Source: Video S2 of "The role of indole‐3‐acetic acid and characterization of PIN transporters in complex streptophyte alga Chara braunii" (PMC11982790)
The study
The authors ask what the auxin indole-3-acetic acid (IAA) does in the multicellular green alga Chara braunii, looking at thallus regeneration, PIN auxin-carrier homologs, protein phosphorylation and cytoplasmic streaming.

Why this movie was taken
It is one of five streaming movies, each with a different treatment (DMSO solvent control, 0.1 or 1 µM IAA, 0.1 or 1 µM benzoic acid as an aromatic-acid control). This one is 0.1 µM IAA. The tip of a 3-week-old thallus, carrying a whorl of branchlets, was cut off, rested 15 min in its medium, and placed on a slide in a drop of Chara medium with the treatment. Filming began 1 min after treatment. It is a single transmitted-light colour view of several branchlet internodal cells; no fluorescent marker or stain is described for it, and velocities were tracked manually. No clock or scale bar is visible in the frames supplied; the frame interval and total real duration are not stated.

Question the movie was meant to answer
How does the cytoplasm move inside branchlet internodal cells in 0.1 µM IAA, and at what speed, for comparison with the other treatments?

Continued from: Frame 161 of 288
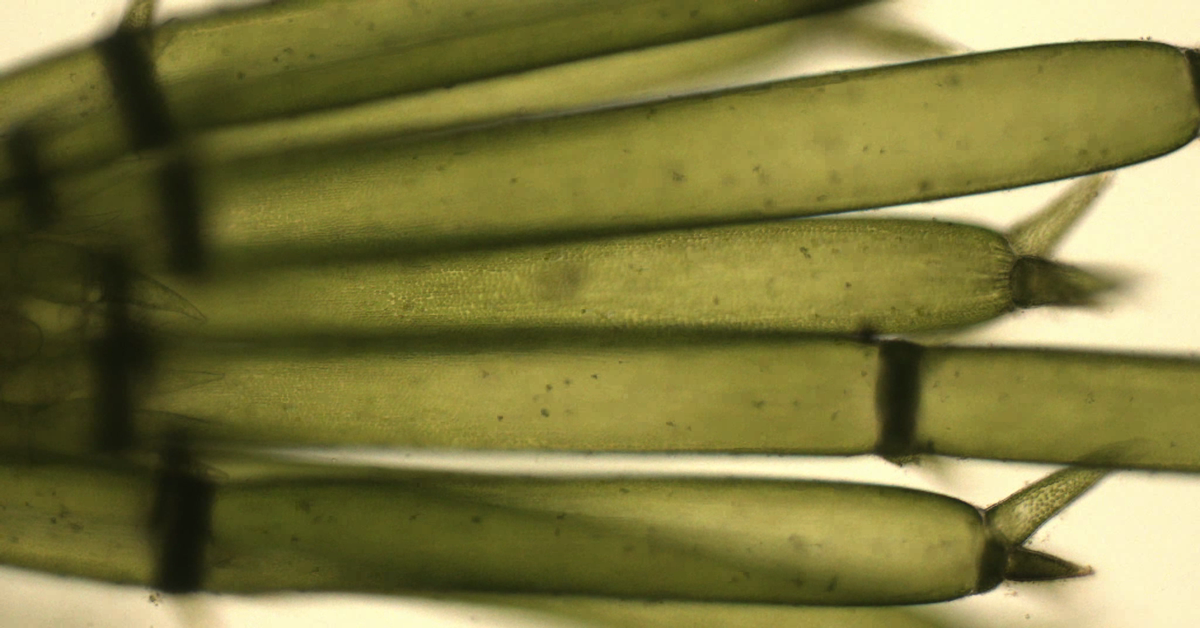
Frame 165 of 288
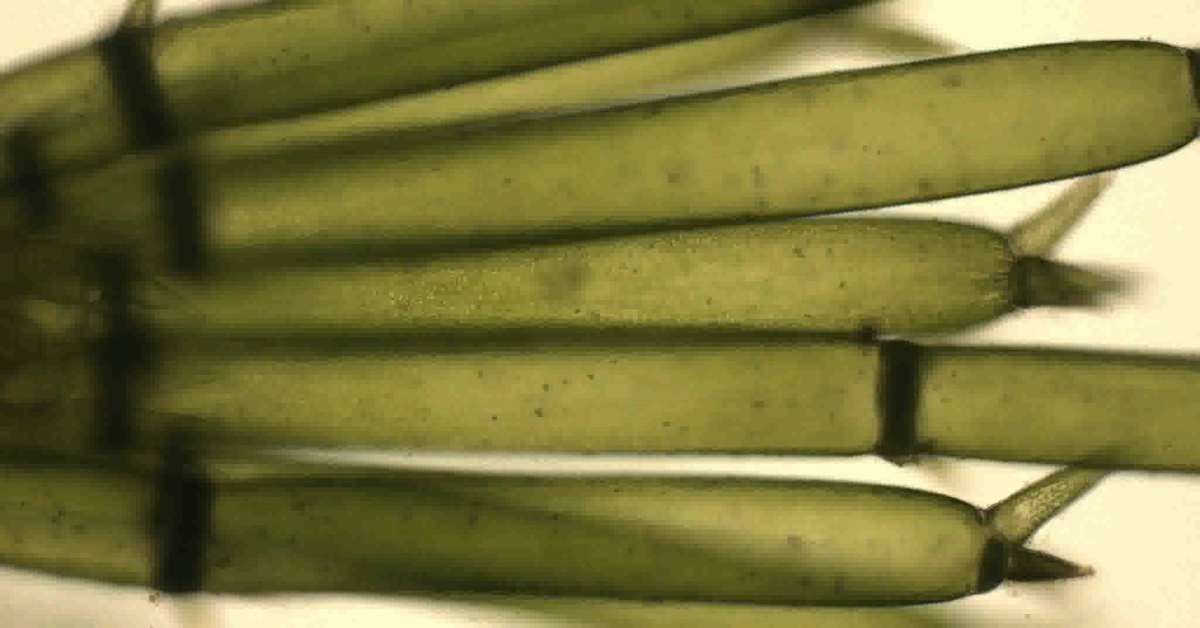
The actin–myosin system keeps driving endoplasm toward the stem node, in small steps with no stall, surge or reversal. In the pointed-tip middle cell, the ragged cluster, a speck nearer the midline and another toward the opposite side all advance by similar amounts. Similar progress across much of the visible width fits one broad stream, so lying near the midline does not by itself slow a particle.

In the branchlet above, one of two neighbouring specks gains slightly on the other, which barely moves. The slower one has crept baseward throughout, so it is an inclusion in slow fluid and not a deposit on the wall. Specks in the branchlet below and in the second pointed-tip branchlet also keep moving, the latter in both directions, but the interval is too short to compare cells.

The diffuse body shows no displacement over these few frames, too few to test its slow tipward drift. The chloroplast rows fade with coarser compression, not plastid loss. Streaming continues in 0.1 µM IAA without a resolvable speed change.

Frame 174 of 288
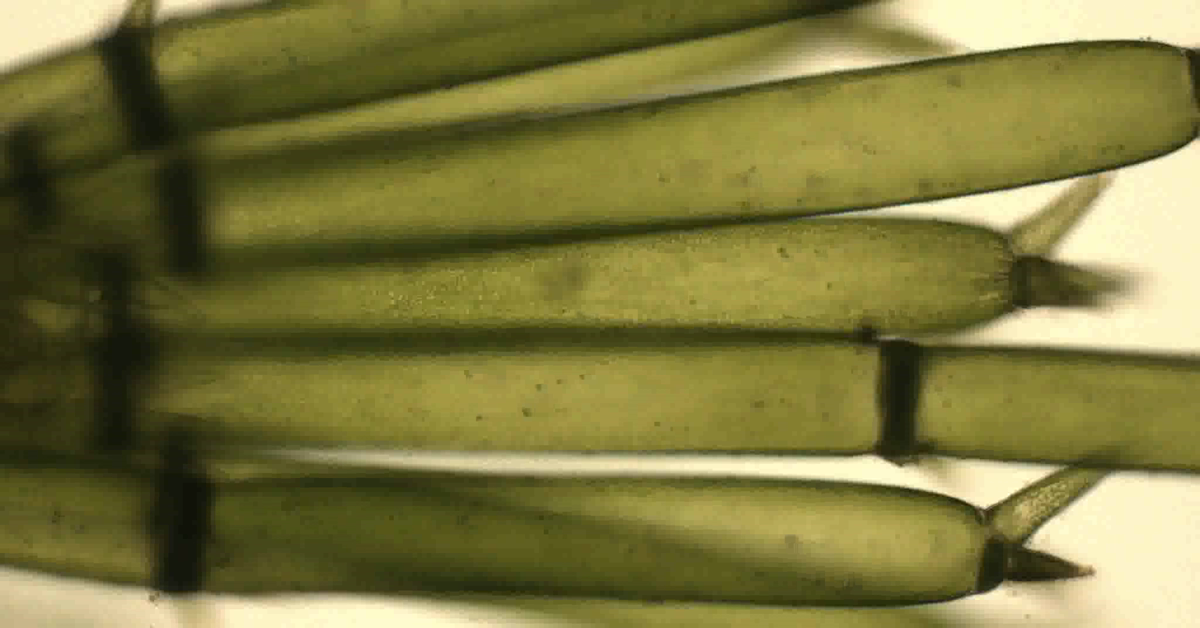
The actin–myosin system keeps both limbs of the stream going, and opposing movement is now plain in two cells. In the second pointed-tip branchlet, the speck that rounded the cell end heads away from the tip along the opposite flank, completing its turn into the baseward limb.

In the branchlet above the pointed-tip middle one, a sharp speck and a broad, blurred body overlap at first, then part. The speck creeps baseward while the body drifts tipward, at least as far. Being out of focus, the body probably lies deeper, in the opposing stream or in sap dragged by it, so here the two limbs are seen one behind the other. Blurred marks in this cell should therefore not all be taken for wall deposits.

In the middle cell, the ragged cluster advances baseward while the diffuse body stays nearly still. In the branchlet below, one speck moves about as far as that cluster while neighbours lag, the same spread within a cell seen before. No change of pace is evident in 0.1 µM IAA.

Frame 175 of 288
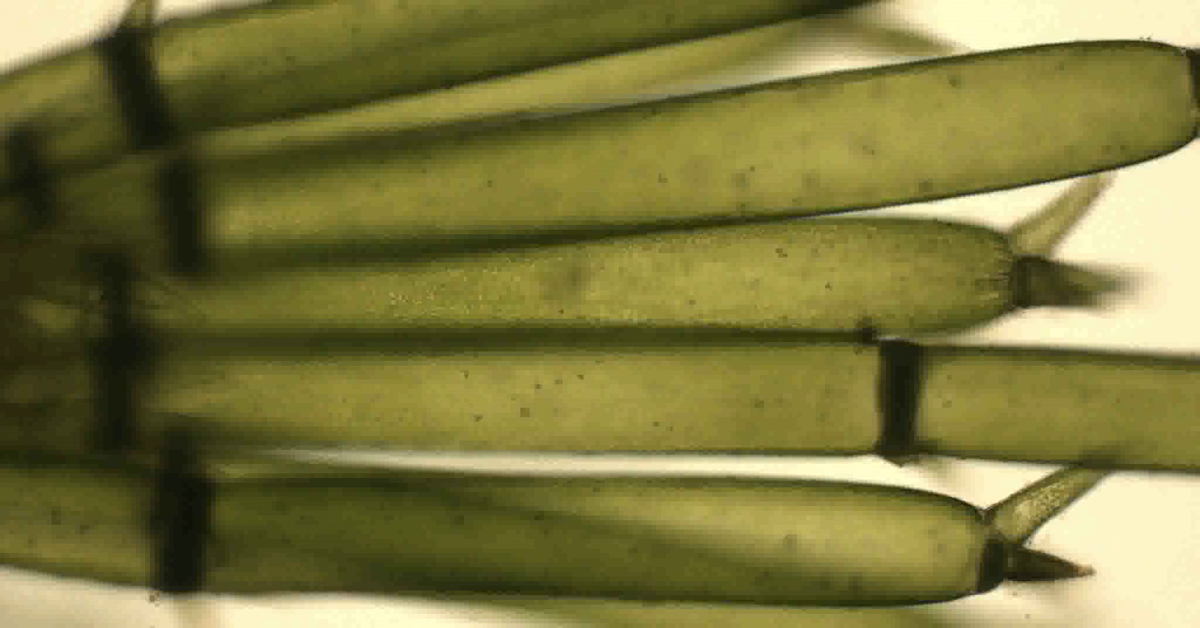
The actin–myosin system is still moving endoplasm, but this single frame step is too short for more than a trace of movement. In the pointed-tip middle cell, the ragged cluster and a few nearby specks shift very slightly baseward. In the branchlet below, the speck group barely advances. The diffuse body in the middle cell shows no clear displacement.

In the branchlet above, the sharp speck is almost stationary, and the blurred body it parted from moves tipward by no more than measurement error. This step neither adds to nor weakens the evidence for opposing limbs, which rests on longer intervals. Other blurred bodies in that cell also hold nearly still over one frame, which cannot separate slow inclusions from wall deposits. I see no stall or reversal, and nothing that suggests a change of pace in 0.1 µM IAA.

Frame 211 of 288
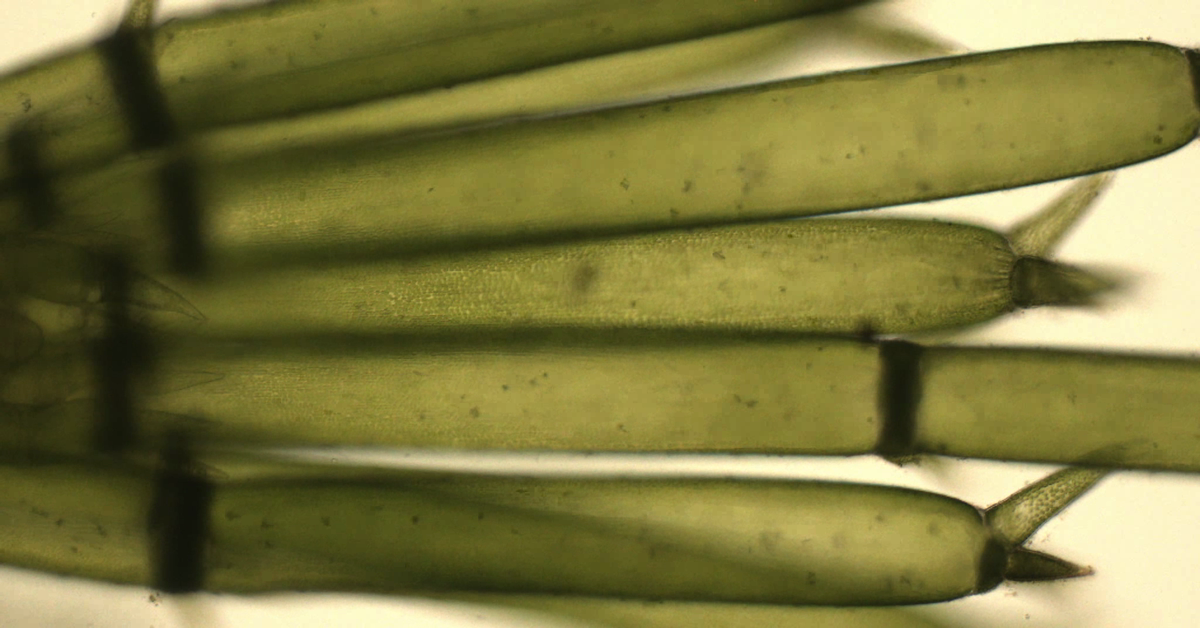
The cells carry opposing streams at several depths. In the branchlet above the pointed-tip middle one, the blurred body drifts tipward about as far as the fastest sharp specks move baseward, while a second, smaller blurred body heads baseward until the two overlap. At this cell's tip, a small group of specks runs tipward along one flank and nears the cell end. Walls and chloroplast rows stay put, so this is flow inside the cells. In the second pointed-tip branchlet, the speck that turned at the tip now runs baseward steadily.

In the branchlet below, beyond its node, another speck reaches the basal end of the next cell, swings round and starts tipward. The circuit therefore closes at basal ends as well as at tips.

The middle cell's diffuse body drifts slowly tipward, by about a fifth of the distance the ragged cluster travels baseward. Having moved baseward, then stalled, it has probably drifted through the level of zero flow into sap dragged by the return stream. The motor has not reversed, since specks in the same cell keep moving baseward. The fastest specks in the branchlet above slightly outrun the cluster. Streaming stays steady in 0.1 µM IAA.

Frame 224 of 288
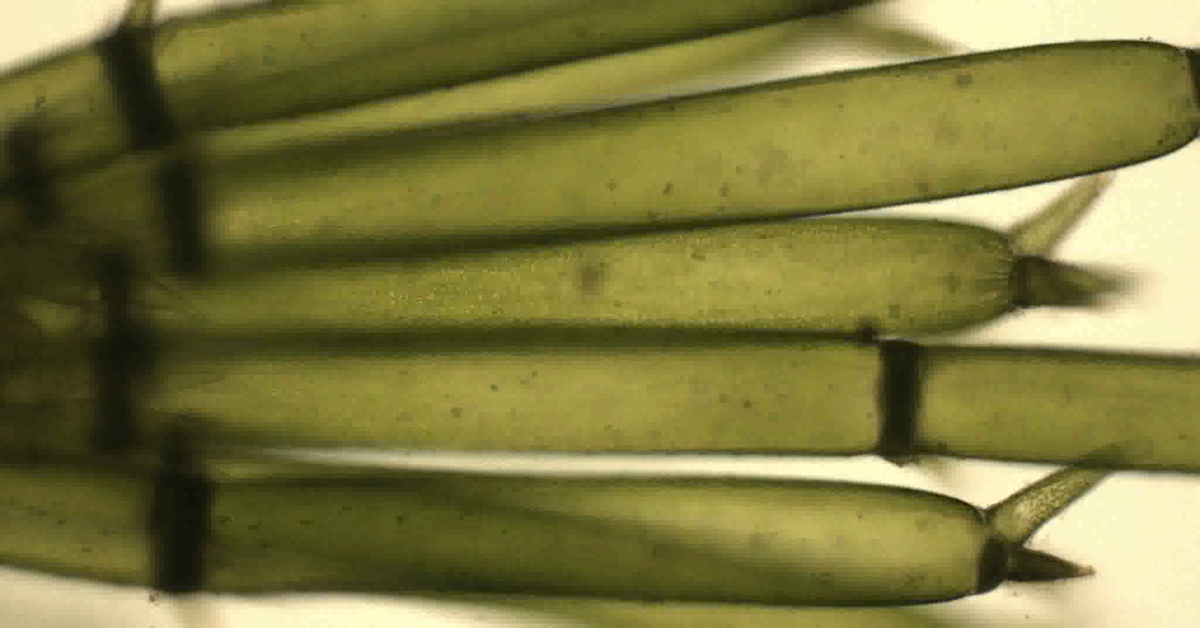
The actin–myosin system still drives the two opposing limbs of the stream. In the branchlet above the pointed-tip middle one, the blurred body keeps drifting tipward, while the body that overlapped it continues baseward and is now clear of it. Their passing without joining means they occupy different flow layers. The tipward body moves about as far as the baseward specks, so it is probably well inside the return flow. At this cell's tip, the group of specks that ran tipward slows and bunches near the end wall, as particles should where the stream bends round.

In the middle cell, the diffuse body creeps slightly farther tipward at about a third of the distance that specks move baseward, as expected just past the zero-flow level. Darker material also appears near the tip, perhaps just carried round the cell end, though it may only have come into focus.

Specks in the branchlet below mostly move somewhat less than the middle cell's fastest ones. Streaming looks steady in 0.1 µM IAA.

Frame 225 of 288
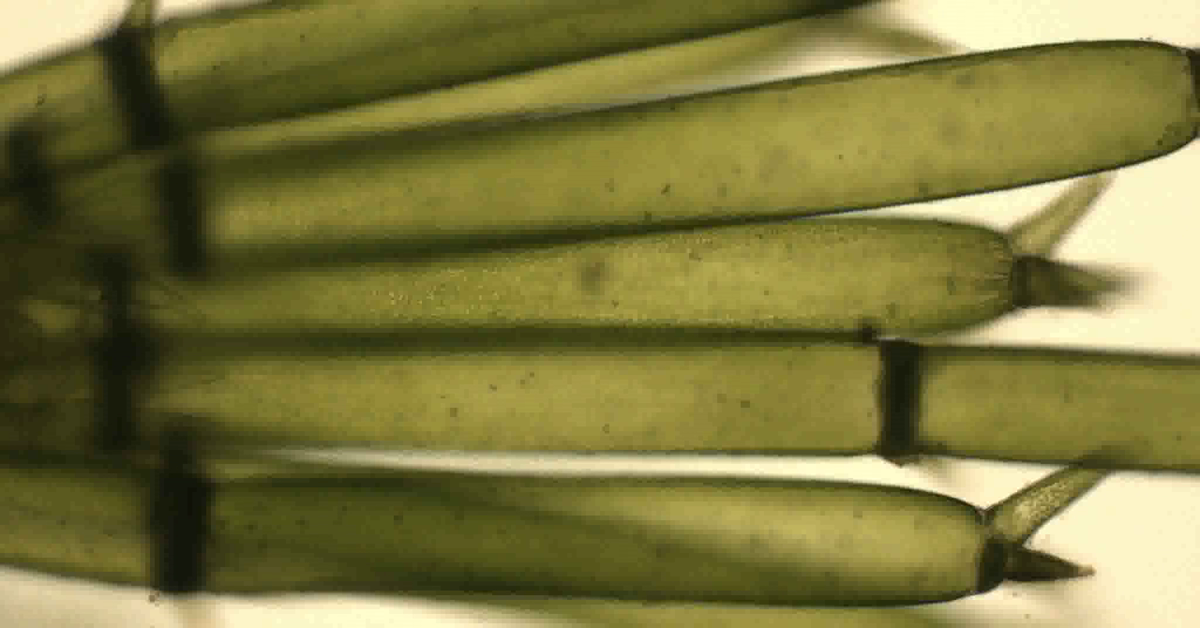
The actin–myosin system is still carrying endoplasm toward the stem node, but a single frame step allows only a trace of movement. In the pointed-tip middle cell, several small specks shift slightly baseward together, as particles in one stream should. Specks in the two flanking branchlets move the same way by similar or slightly smaller amounts, and none visibly stalls or reverses.

The middle cell's diffuse body and the blurred body in the branchlet above may edge tipward. Both shifts are about the size of measurement error and both bodies have soft outlines, so they agree with the return-flow reading without strengthening it. The darker material near the middle cell's tip has barely moved, so this step cannot show whether it came round the cell end or just into focus. The cortex loses grain with coarser compression, not plastid change. Streaming persists in 0.1 µM IAA, with no resolvable change in speed.

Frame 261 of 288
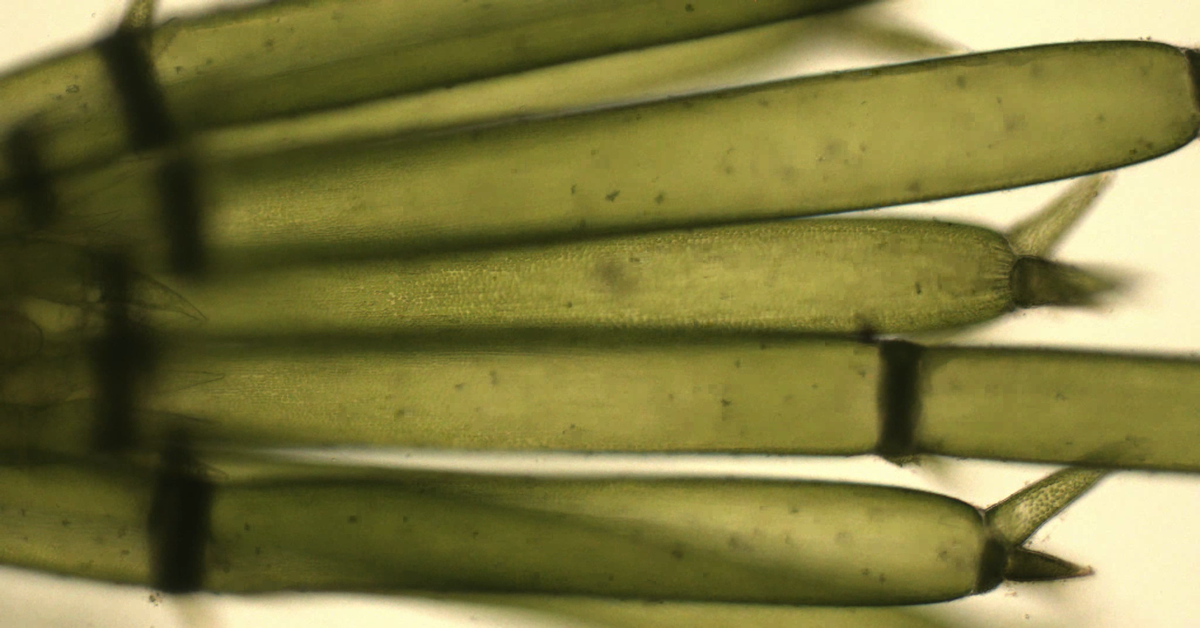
The actin–myosin system keeps both limbs of the stream running, and in two cells material now turns from one into the other. In the branchlet above the pointed-tip middle one, the group of specks bunched at the tip swings onto the opposite side of its path and moves off baseward along the wall. In the second pointed-tip branchlet, a dark clump brought by the tipward limb rounds the cell end. These turns join the limbs into one closed loop. In the first cell, the tipward blurred body passes a slow baseward speck and covers nearly as much ground as the fastest baseward ones, as such a loop should give.

In the middle cell, the diffuse body's tipward drift is now unmistakable, at roughly a third of the baseward specks' distance. It also spreads and blurs, so it has probably sunk further toward the return limb. The dark material near the tip has sharpened and moved baseward, which fits delivery round the cell end, though that turn was hidden.

In the branchlet below, one speck moves only about half as far as another, and a slow speck in the branchlet above covers about a third of its fastest neighbour's distance. Each holds its pace, so these look like stable flow positions, not motor faltering. Streaming shows no evident speed change in 0.1 µM IAA.

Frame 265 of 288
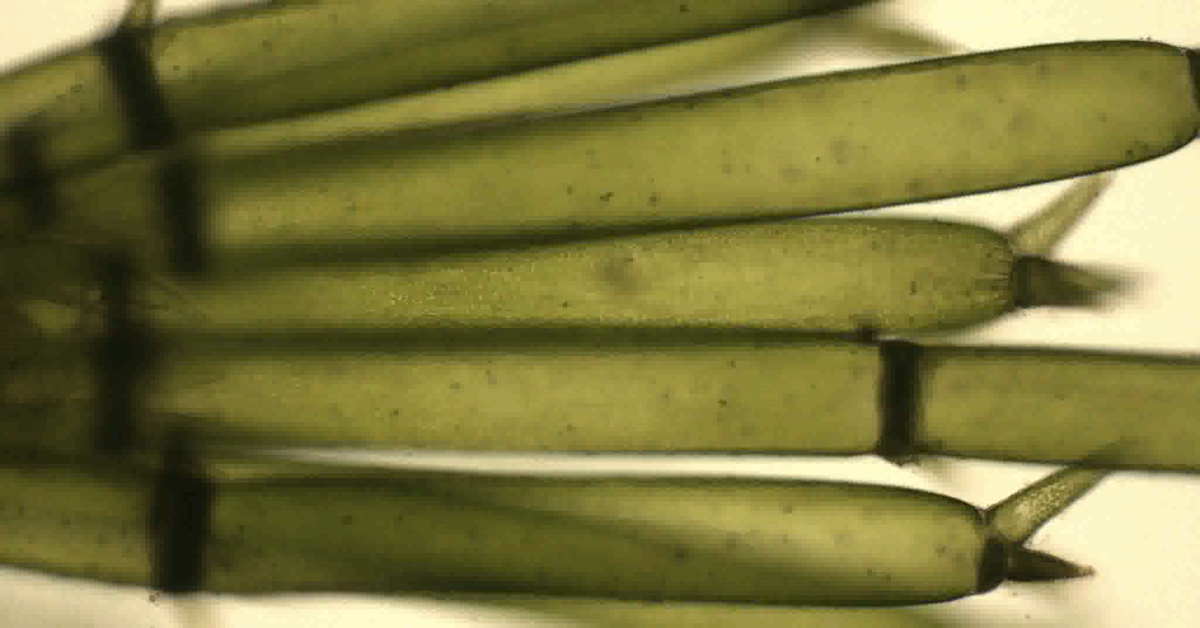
The actin–myosin system keeps both limbs of the stream going, with small, even steps and no stall. In the branchlet above the pointed-tip middle one, the sharp dark clump and a speck beside it creep baseward while the blurred body edges tipward by a broadly similar distance. Two or three other inclusions in that cell also edge tipward, more slowly, so the return flow is a broad counter-stream and not one stray particle. The specks that turned at this cell's tip continue baseward along the wall.

In the middle cell, a small speck moves baseward while the diffuse body shifts tipward by about half as much, so it still seems only weakly dragged, just beyond the zero-flow level. Specks in the branchlet below advance at a pace comparable to those above. The interval is too short to rank the cells, but streaming persists in 0.1 µM IAA with no resolvable speed change.

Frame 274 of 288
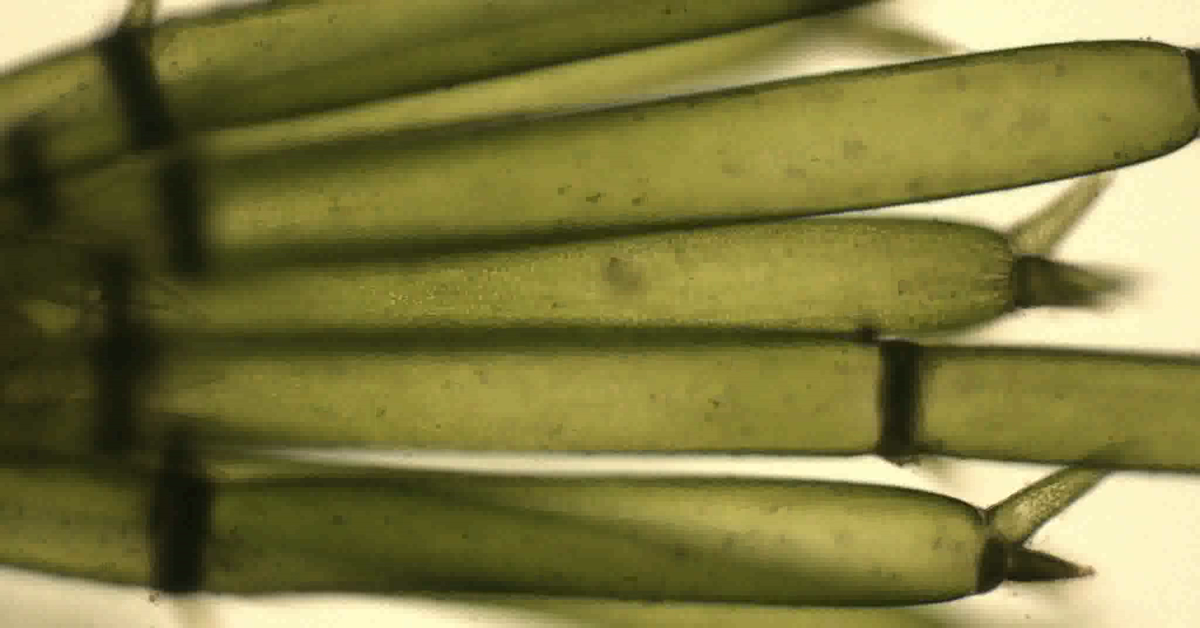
The actin–myosin system keeps both limbs of the stream going. In the branchlet above the pointed-tip middle one, the large blurred body drifts tipward about as far as the sharp clump and its neighbouring speck move baseward. At least two other inclusions in that cell also drift tipward, though only about a third to half as far. Such graded motion fits inclusions at different depths, probably with the slower ones nearer the zero-flow level. The clump and its neighbour keep nearly the same spacing, as particles in one stream should.

In the middle cell, the ragged cluster that first appeared at the tip has come so far baseward that it now passes over the diffuse body, which barely shifts. The cluster gives the body a seemingly darker, compact core; the body itself has not contracted. Sharp endoplasm sliding over a blurred, nearly still body supports the view that the body lies deeper, in slow sap. In the branchlet below, one speck covers well under half the clump's distance while others nearly keep up. Streaming continues in 0.1 µM IAA without an evident speed change.

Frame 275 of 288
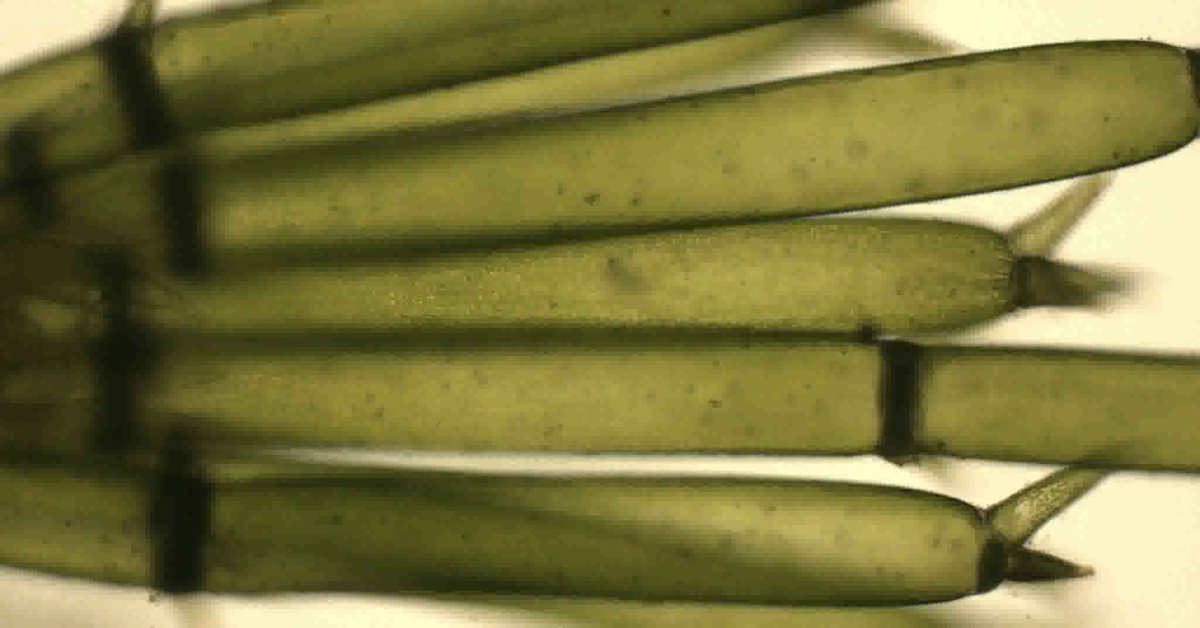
The actin–myosin system keeps carrying endoplasm toward the stem node, though one frame step allows only a trace of movement. In the branchlet above the pointed-tip middle one, the dark clump and its two neighbours edge baseward together and nearly keep their spacing, as particles in one stream should. Several specks in the branchlet below shift by a similar small amount, while one near its edge shows no clear displacement. The inclusions moving tipward in the branchlet above shift by no more than measurement error.

In the middle cell, the diffuse body looks more drawn out, with the ragged cluster at its baseward end. The two are in different flow layers, the cluster passing over the body, so the drawn-out shape comes partly from their overlap and partly from a change in compression, not from the body being stretched by the stream. Streaming persists in 0.1 µM IAA with no resolvable speed change.

